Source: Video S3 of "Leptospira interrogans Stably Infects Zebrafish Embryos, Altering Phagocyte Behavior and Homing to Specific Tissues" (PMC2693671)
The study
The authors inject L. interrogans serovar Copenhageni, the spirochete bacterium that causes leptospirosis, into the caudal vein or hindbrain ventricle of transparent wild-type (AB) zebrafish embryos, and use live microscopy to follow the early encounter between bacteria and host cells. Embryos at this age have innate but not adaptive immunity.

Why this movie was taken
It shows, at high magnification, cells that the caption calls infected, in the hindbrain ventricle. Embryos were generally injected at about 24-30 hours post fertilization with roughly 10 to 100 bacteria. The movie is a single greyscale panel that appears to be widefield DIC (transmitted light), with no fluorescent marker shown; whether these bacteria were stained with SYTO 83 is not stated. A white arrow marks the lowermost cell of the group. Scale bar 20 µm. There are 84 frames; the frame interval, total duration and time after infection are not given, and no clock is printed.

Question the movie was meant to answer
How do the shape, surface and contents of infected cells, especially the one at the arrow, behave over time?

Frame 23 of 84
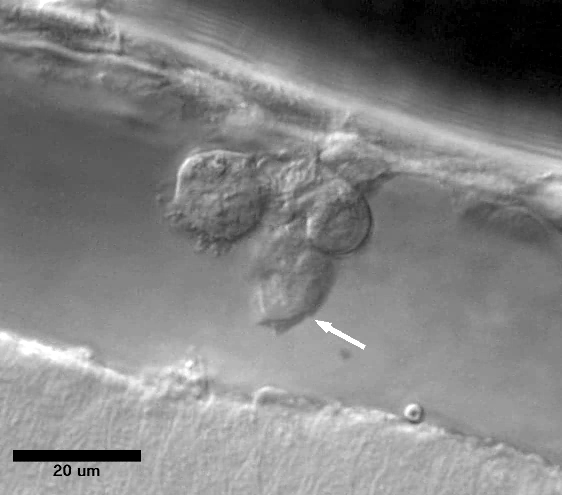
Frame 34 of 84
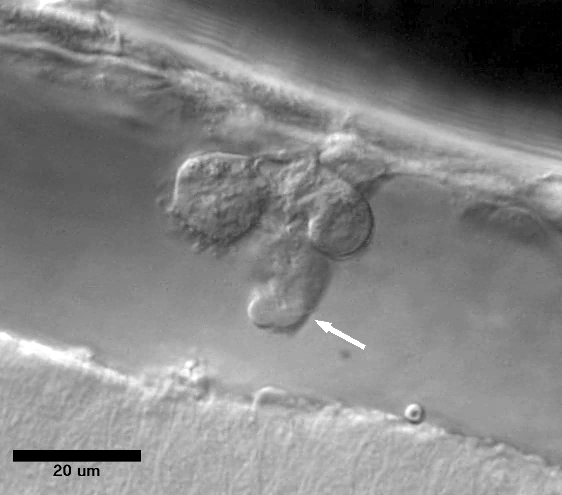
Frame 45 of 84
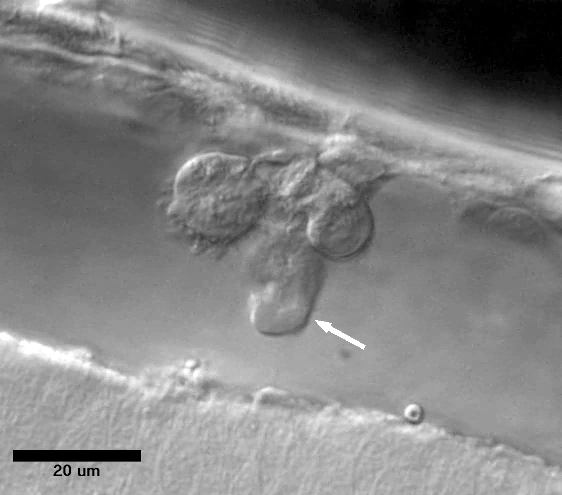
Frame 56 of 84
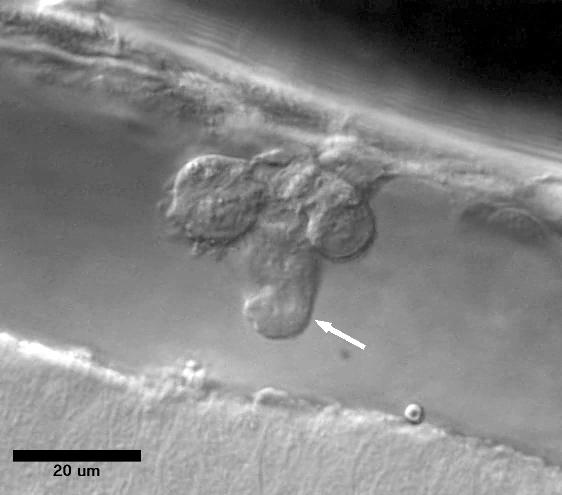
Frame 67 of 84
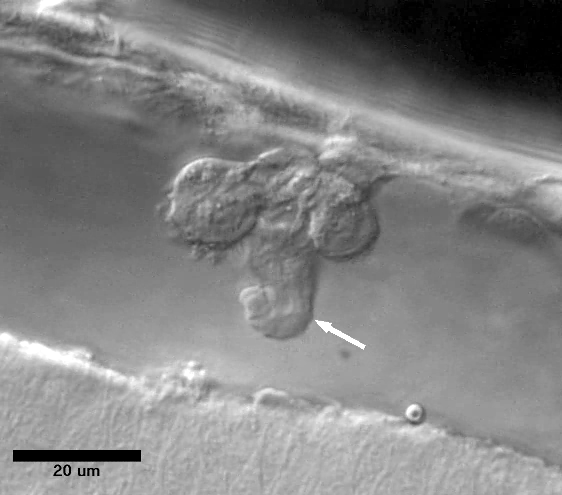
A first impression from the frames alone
The same flank produces successive protrusions while surface folds travel from it toward the tip. Seen: a pointed fold slides steadily from this flank along the lower margin toward the arrow (frames 1-34). A blunt lobe erupts on the same flank between about frames 27 and 31, a knobby lobe grows there around frames 50-56, and a ring-like lobe follows around frames 62-67. The arrow-side wall meanwhile becomes straight and much quieter. Inference: a locally weak cortex, or front-like polarity with cortical flow carrying old protrusions away from a fixed site of new ones. This pattern is unusual for a cell hanging in fluid with no substrate under its active end. A slow turn of the cell about its long axis could mimic the flow.

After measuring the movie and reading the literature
Blebbing infected cell carries its surface one way
One host cell hanging in the brain fluid of an infected fish embryo put out three lobes on the same side, and the surface creases were carried along its edge in one direction much faster than its inside moved, so its blebbing looks organised rather than random.

This is one cell in one movie, without a clock, molecular marker or uninfected control. The tests that would settle mechanism (labelled cortex, 3D imaging, a death marker) cannot be run here.

The arrowed cell hangs from the roof of the hindbrain ventricle with its lower end free in fluid. The authors present it as blebbing "similar to that seen during apoptosis". The first reader saw protrusions arising repeatedly on one flank while folds slide from there towards the tip. The pixels support this.

A fold present at frame 1 slides about 6 um along the margin by frame 34. Three lobes appear on the same flank, at about frames 29, 49-52 and 58-64, and their creases follow the same path. With automatically chosen points, 116 of 147 tracks on the flank and lower rim go flank-to-tip, 27 are still and 4 go backwards. All 12 time windows agree, one only weakly; the direction flips when the movie is tracked in reverse. Neither neighbouring cell shows a one-way flow, and fixed objects barely move. The lobe sites climb 1.4-2.8 um, so the source is a sector, not a point. The first lobe's onset coincides with a compression key frame and is uncertain by a frame or two.

Rotation was the reader's worry. The core and arrow-side rim are several times slower than the flank (medians 0.09 and 0.10 against 0.54 px per frame), and rigid rotation fits poorly in five of seven windows, though the last looks swirl-like. Two results count against a pure surface flow: material well inside the flank also moves, at about half the rim speed, and the arrow rim drifts slightly the same way. The far surface was never imaged. The arrow wall was slow from the start, so it did not "become" quieter.

The best reading is polarised blebbing with one-way transport of the surface and the material beneath it (about 70%). Direction and asymmetry are seen; cortex, contraction, a functional front and a weak cortex are untested. Completed apoptosis is unlikely, early death is not excluded.

The claim that this is unusual without a substrate is not supported: zebrafish progenitors polarise in suspension with rearward cortical flow, germ cells bleb at the front with backward actin flow, and suspended macrophages are reported to swim by such flow (cited). The paper mentions the blebbing as relatively rare, without its direction, and neither figure shows it. Four other movies give no repeat and no fair test. It is a new case of a known behaviour; nothing ties it to infection.

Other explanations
1. Rotation or swing of the tip in the image plane (about 12%). For: flank material moves in depth, arrow rim drifts slightly the same way, last window rigid-fit R2 0.70, second window 0.66. Against: R2 0.26-0.57 in the other five; rim angular speed 0.9-1.9 deg/frame versus 0.07-0.37 on the arrow side; fold 1 turns 68 deg in 33 frames while the granule group at the base moves 8 px in 41 frames. A minor contribution is likely enough.
2. Roll about the long axis, the reader's worry (about 6%). Against: fold 1 moves down 23-25 px as well as right 31-32 px, as a sharp silhouette. The far surface was not imaged, so the decisive test cannot be run.
3. Circus movement, a bleb rolling around the cell (about 5%). Against: lobes recur on one flank, only creases travel. No readable paper on it was found.
4. Apoptotic blebbing, the authors' comparison, as sole explanation (about 5%). Against: no fragmentation in 84 frames and an ordered flow. Early death is not excluded.
5. Drift, focus or compression (about 2%). Against: fixed objects, neighbours and time reversal.
'Locally weak cortex' is compatible with the best explanation and untested.

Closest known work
Nearest: PMC4328143 (passages read): zebrafish progenitor cells, also in suspension, polarise into stable-bleb cells with a bleb front and rearward cortical flow. Same: front bleb and rearward flow without an adhesive substrate. Different: one stable bleb, early progenitors, cortex imaged. Left as new: only that a similar pattern appears in one infected, presumably macrophage, cell attached at its neck in the hindbrain ventricle of a living embryo, with repeated lobes.
PMC7588466 (passages read): zebrafish germ cells bleb at the front with rearward actin flow, within tissue. PMC9337749 (passages read): review; blebs once seen as apoptotic hallmarks, later as common protrusions; actin flow carries bleb inhibitors rearward. PMC12148041 (passages read): fly fat body cells swim in vivo by rearward actomyosin waves; it summarises RAW 264.7 macrophages (O'Neill 2018) and T cells (Aoun 2020) swimming by rearward cortical flow, neither original opened. PMC9614430 (passages read): review citing the suspended-macrophage work. Searches for zebrafish macrophage or Leptospira blebbing found no direct match other than the source.

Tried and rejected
Automatic outline: breaks at lobe notches (f21-28, f63-74) and near the arrow, used only for kymographs. Kymograph lag correlation: biased to zero on the arrow side by the static arrow and shading, and gives similar angular speeds at several depths on the flank, so it does not separate rim from inside. Whole-pixel tracker: can accumulate error, replaced by subpixel tracking. Rigid rotation as the full explanation: rejected. Hand-picked marks as the main evidence: replaced by unselected seeds with time reversal and neighbour controls. Speed in um/min: impossible. Repeat in S2: cells move too much between frames.

